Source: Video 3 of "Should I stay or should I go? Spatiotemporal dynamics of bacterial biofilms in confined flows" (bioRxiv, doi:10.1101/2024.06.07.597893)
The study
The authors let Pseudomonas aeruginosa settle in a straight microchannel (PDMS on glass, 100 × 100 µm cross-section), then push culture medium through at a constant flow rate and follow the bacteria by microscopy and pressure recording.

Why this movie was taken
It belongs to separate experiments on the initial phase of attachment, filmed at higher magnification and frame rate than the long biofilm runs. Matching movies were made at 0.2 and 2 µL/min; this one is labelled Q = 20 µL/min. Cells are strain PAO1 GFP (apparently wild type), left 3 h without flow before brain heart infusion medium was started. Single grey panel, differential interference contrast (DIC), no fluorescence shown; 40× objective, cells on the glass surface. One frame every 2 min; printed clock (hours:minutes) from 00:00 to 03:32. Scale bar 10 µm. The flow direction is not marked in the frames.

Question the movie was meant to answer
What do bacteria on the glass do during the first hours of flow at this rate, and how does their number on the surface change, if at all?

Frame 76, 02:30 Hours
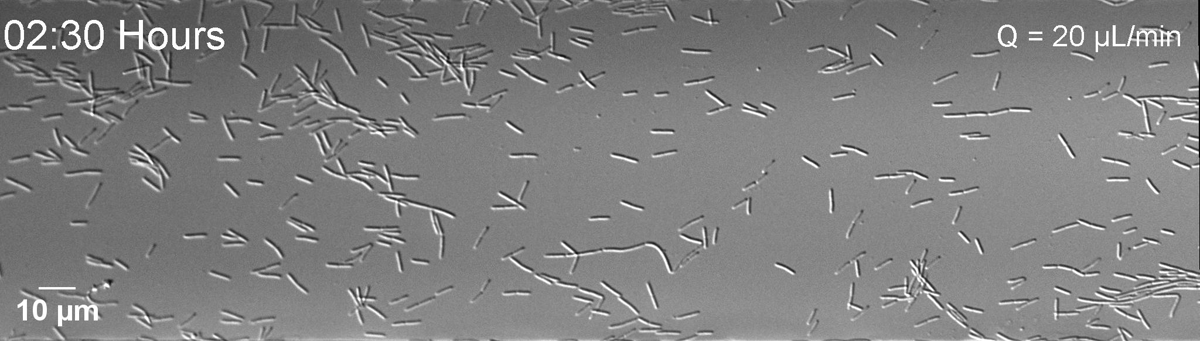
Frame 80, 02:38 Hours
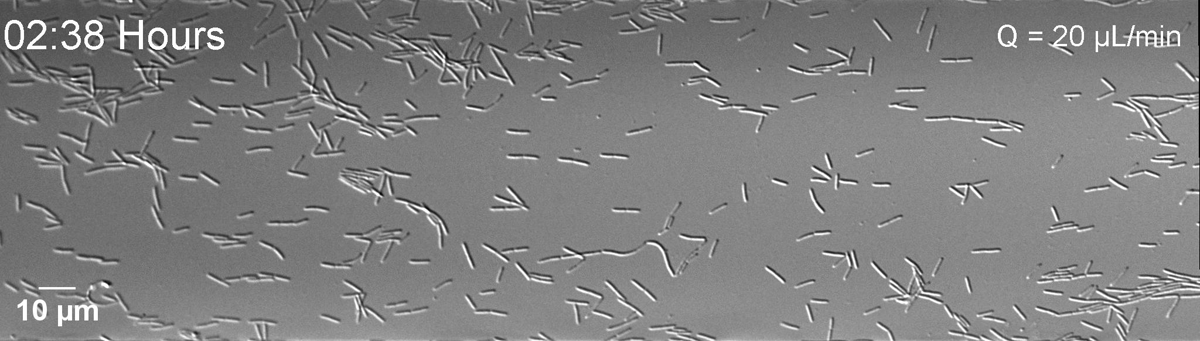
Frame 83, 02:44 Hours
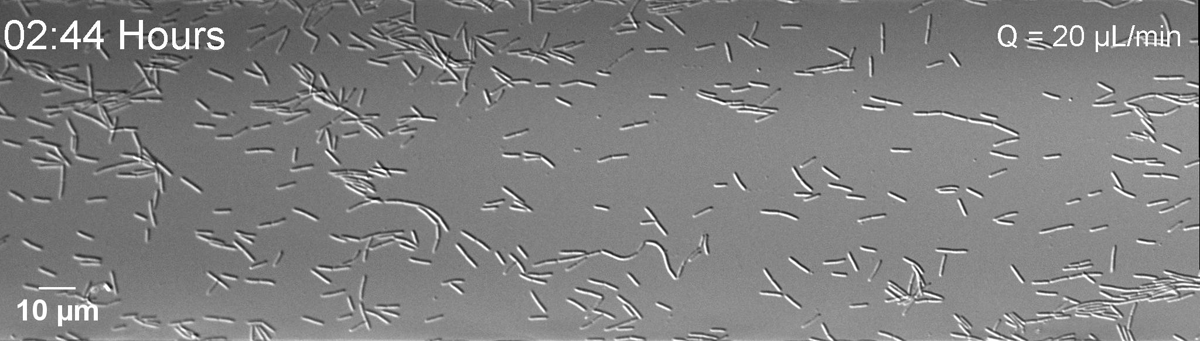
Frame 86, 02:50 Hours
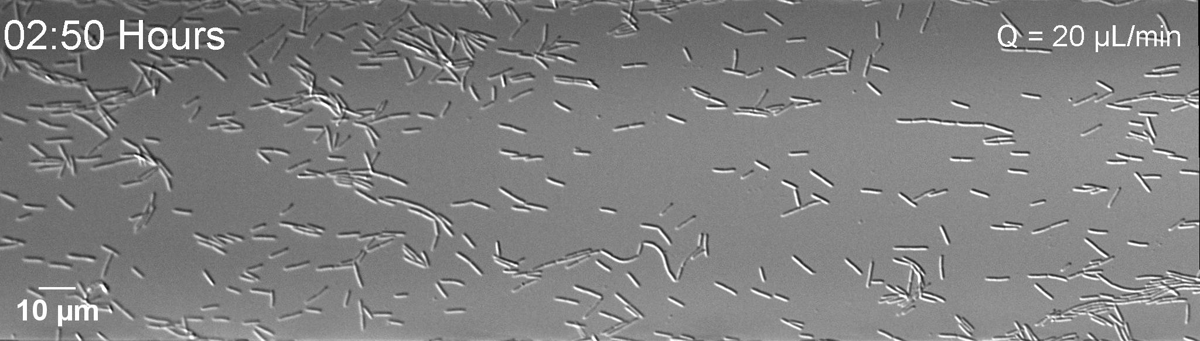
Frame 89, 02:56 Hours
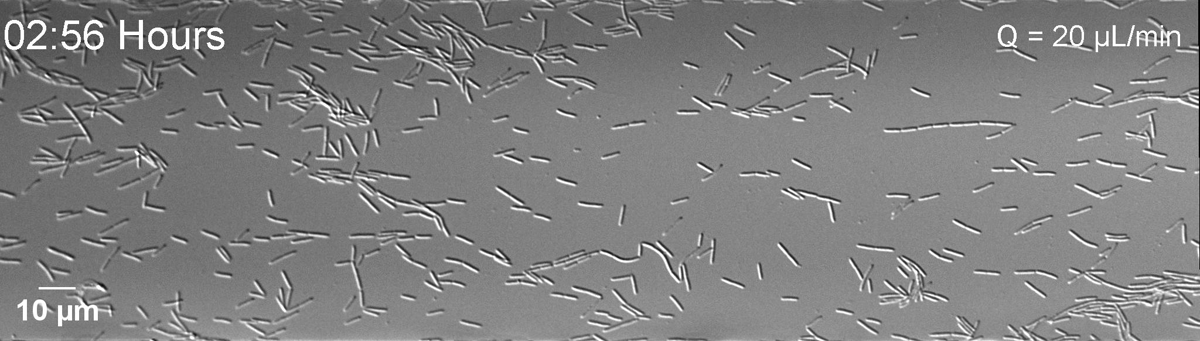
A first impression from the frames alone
The unseparated string lengthens almost entirely at one end. Read roughly off the contact sheets, the string grows from about 24 to 55 µm between 02:30 and 03:32. Its left end advances by about 35-40 µm, while its right end wanders over several µm with little net travel. A freely growing string should extend both ways. One-sided extension suggests that the right end is held better and internal growth pushes the rest along the glass, or that pili on left-end cells pull that way. If a held end and drag set the direction, the left would be downstream and the string would be an early streamer-like form. However, it bends sharply at 03:26, so it is not simply a tail kept taut by flow. The notes record growth, sliding and pivoting, but not this asymmetry. The end positions are seen; the anchor, the mechanism and any link to flow direction are inference.

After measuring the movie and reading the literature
String grows while sliding, not from an anchor
A string of joined bacteria on glass more than doubles its length in an hour and its left end makes nearly all the net advance, but for most of that hour the whole string, right end included, is sliding left while it grows, so the right end is not a fixed anchor; what drives the slide is untested.

The cause of the sliding cannot be tested in this movie: flow direction is unmarked, and there is no flow reversal or pilus mutant. What can be tested is whether the string grows from a held right end, and for most of the hour it does not.

The string's growth is easy to follow. Four linked cells at frame 70 become eight by frame 98, by division and without recruits; arc length doubles in about 49 min. From frame 76 to 107 the left end advances 37.5 µm while the right end finishes 3.6 µm from its start, so the first reader's net figures hold.

Between frames 70 and 99, however, the right end itself travels 15 µm left. The centre moves 0.92 µm per µm of elongation, whereas growth from a fixed end gives at most 0.5; automatic tracking, noisier at the right, still gives about 0.74. In the last 16 min the ends separate about equally and the right end returns toward its start, which makes the net record look like a held end. That last part is less certain because the tip is crowded.

The string is not alone. Of 15 other growing long objects in the movie, 10 shifted left and 1 right; 7 moved both ends left and none both ends right. Of 270 rod tracks, 142 went left and 62 right. Static marks exclude stage drift. But rod tracks starting in frames 70-98 are nearly balanced, 26 to 21, so shared drift may not explain this string at that time. The other movies do not give a clean contrast: 56/34 at 0.2 µL/min, and at 2 µL/min 122/80 that becomes 60/61 with stricter linking. Flow dependence is therefore not shown.

The paper's text, Fig. 2 and Fig. 6 put flow from right to left in other experiments. If shared, left is downstream and slipping under drag is plausible. Against it, the drift is not strongest at mid-channel, it fades at constant flow, and pole swings lean the other way. Pilus-driven motion stays open. A taut streamer is unlikely: the string kinks at frames 92-95 and 104, and a second string buckles.

The passages and figures examined, including Fig. 4, the only one of this experiment, describe no strings or directional drift. The nearest paper opened, PMC5856753, already shows one-sided advance of growing rods through polar adhesion; PMC6274349 shows attached filaments elongating and buckling in flow. What remains is one growing string that slid as a whole.

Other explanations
1. Right end held, growth pushes the left end. For: little net travel of the right tip over f76-107; a T-shaped neighbour contacts it after f100. Against: it retreats 10 µm, then returns 6 µm; zero-motion point outside the string. A fixed anchor is rejected for f70-99; intermittent grip remains. 0.1.

2. Active pulling to the left by pili. For: drift is not peaked at mid-channel, fades at constant flow, and is not clearly flow-dependent; rods move individually. Against: if left is downstream it opposes the known upstream twitching. Untested (no mutant, no direction). If flow ran left to right this leads. 0.35.

3. Taut early streamer. For: lies along the channel axis. Against: cells stay in the glass focal plane; kinks at f92-95 and f104; a second string buckles at f72-96. 0.05.

4. Cells joining at the left. Against: 4 to 8 cells by division. 0.03.

5. Stage drift or digitising error. Against: static dot and background; error about 2 px against 55-148 px. 0.01.

6. Chance direction of one string. For: rod tracks starting f70-98 are nearly balanced, 26/21. Against: 10 of 15 other long objects went left, 1 right. 0.2.
(2, 6 and the drag reading can overlap.)

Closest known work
Nearest: PMC5856753 (passages opened). E. coli and P. aeruginosa stick more at one pole, so the centre of a growing cell shifts (asymmetry 0 to 0.5). Same: one-sided advance of growing attached rods. Differs: single cells and microcolonies; here a string whose 0.92 exceeds the fixed-pole limit, so sliding is needed. What is left as new: only that en bloc slide of one growing string.
PMC6274349 (passages opened): filamentous E. coli align with flow, elongate and buckle when adhesion holds their ends. Differs: undivided filaments, other species.
PMC6787227 (passages opened): model of twitching in flow; upstream twitching peaks near 0.1 Pa and drag dominates above; the source paper quotes 2 Pa. Differs: simulated single cells.
Shen et al. 2012 (upstream twitching): cited in PMC6787227, not readable.
PMC13506060 (abstract opening only): chains in liquid crystal lengthen and buckle; no flow.

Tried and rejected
My first draft said the drift is present at 2 and 20 but absent at 0.2 µL/min, from step means (-0.93, -1.35, +0.22). Track counts do not support that, so the claim is withdrawn. Step means also depend on the matching limit (20 µL/min: -0.50 at 8 px, -1.35 at 16 px).
Flow direction from pole swings: free left/right 15/24 at 20, 22/26 at 0.2, 18/15 at 2 µL/min: inconclusive, leaning against left = downstream.
First segmentation too strict, one run without output; replaced. Dot at x 974 too faint to track. Automatic end tracking (left -4.70, right -0.92 px/frame, n 30) agrees at the left end and gives a slower right end than by hand; it would make centre shift/elongation about 0.74, still above 0.5.
Side result, not pursued: near-stationary rods elongate with similar doubling (62, 57, 64 min at 20, 2, 0.2 µL/min), unlike the paper's count-based times; selection may bias it.

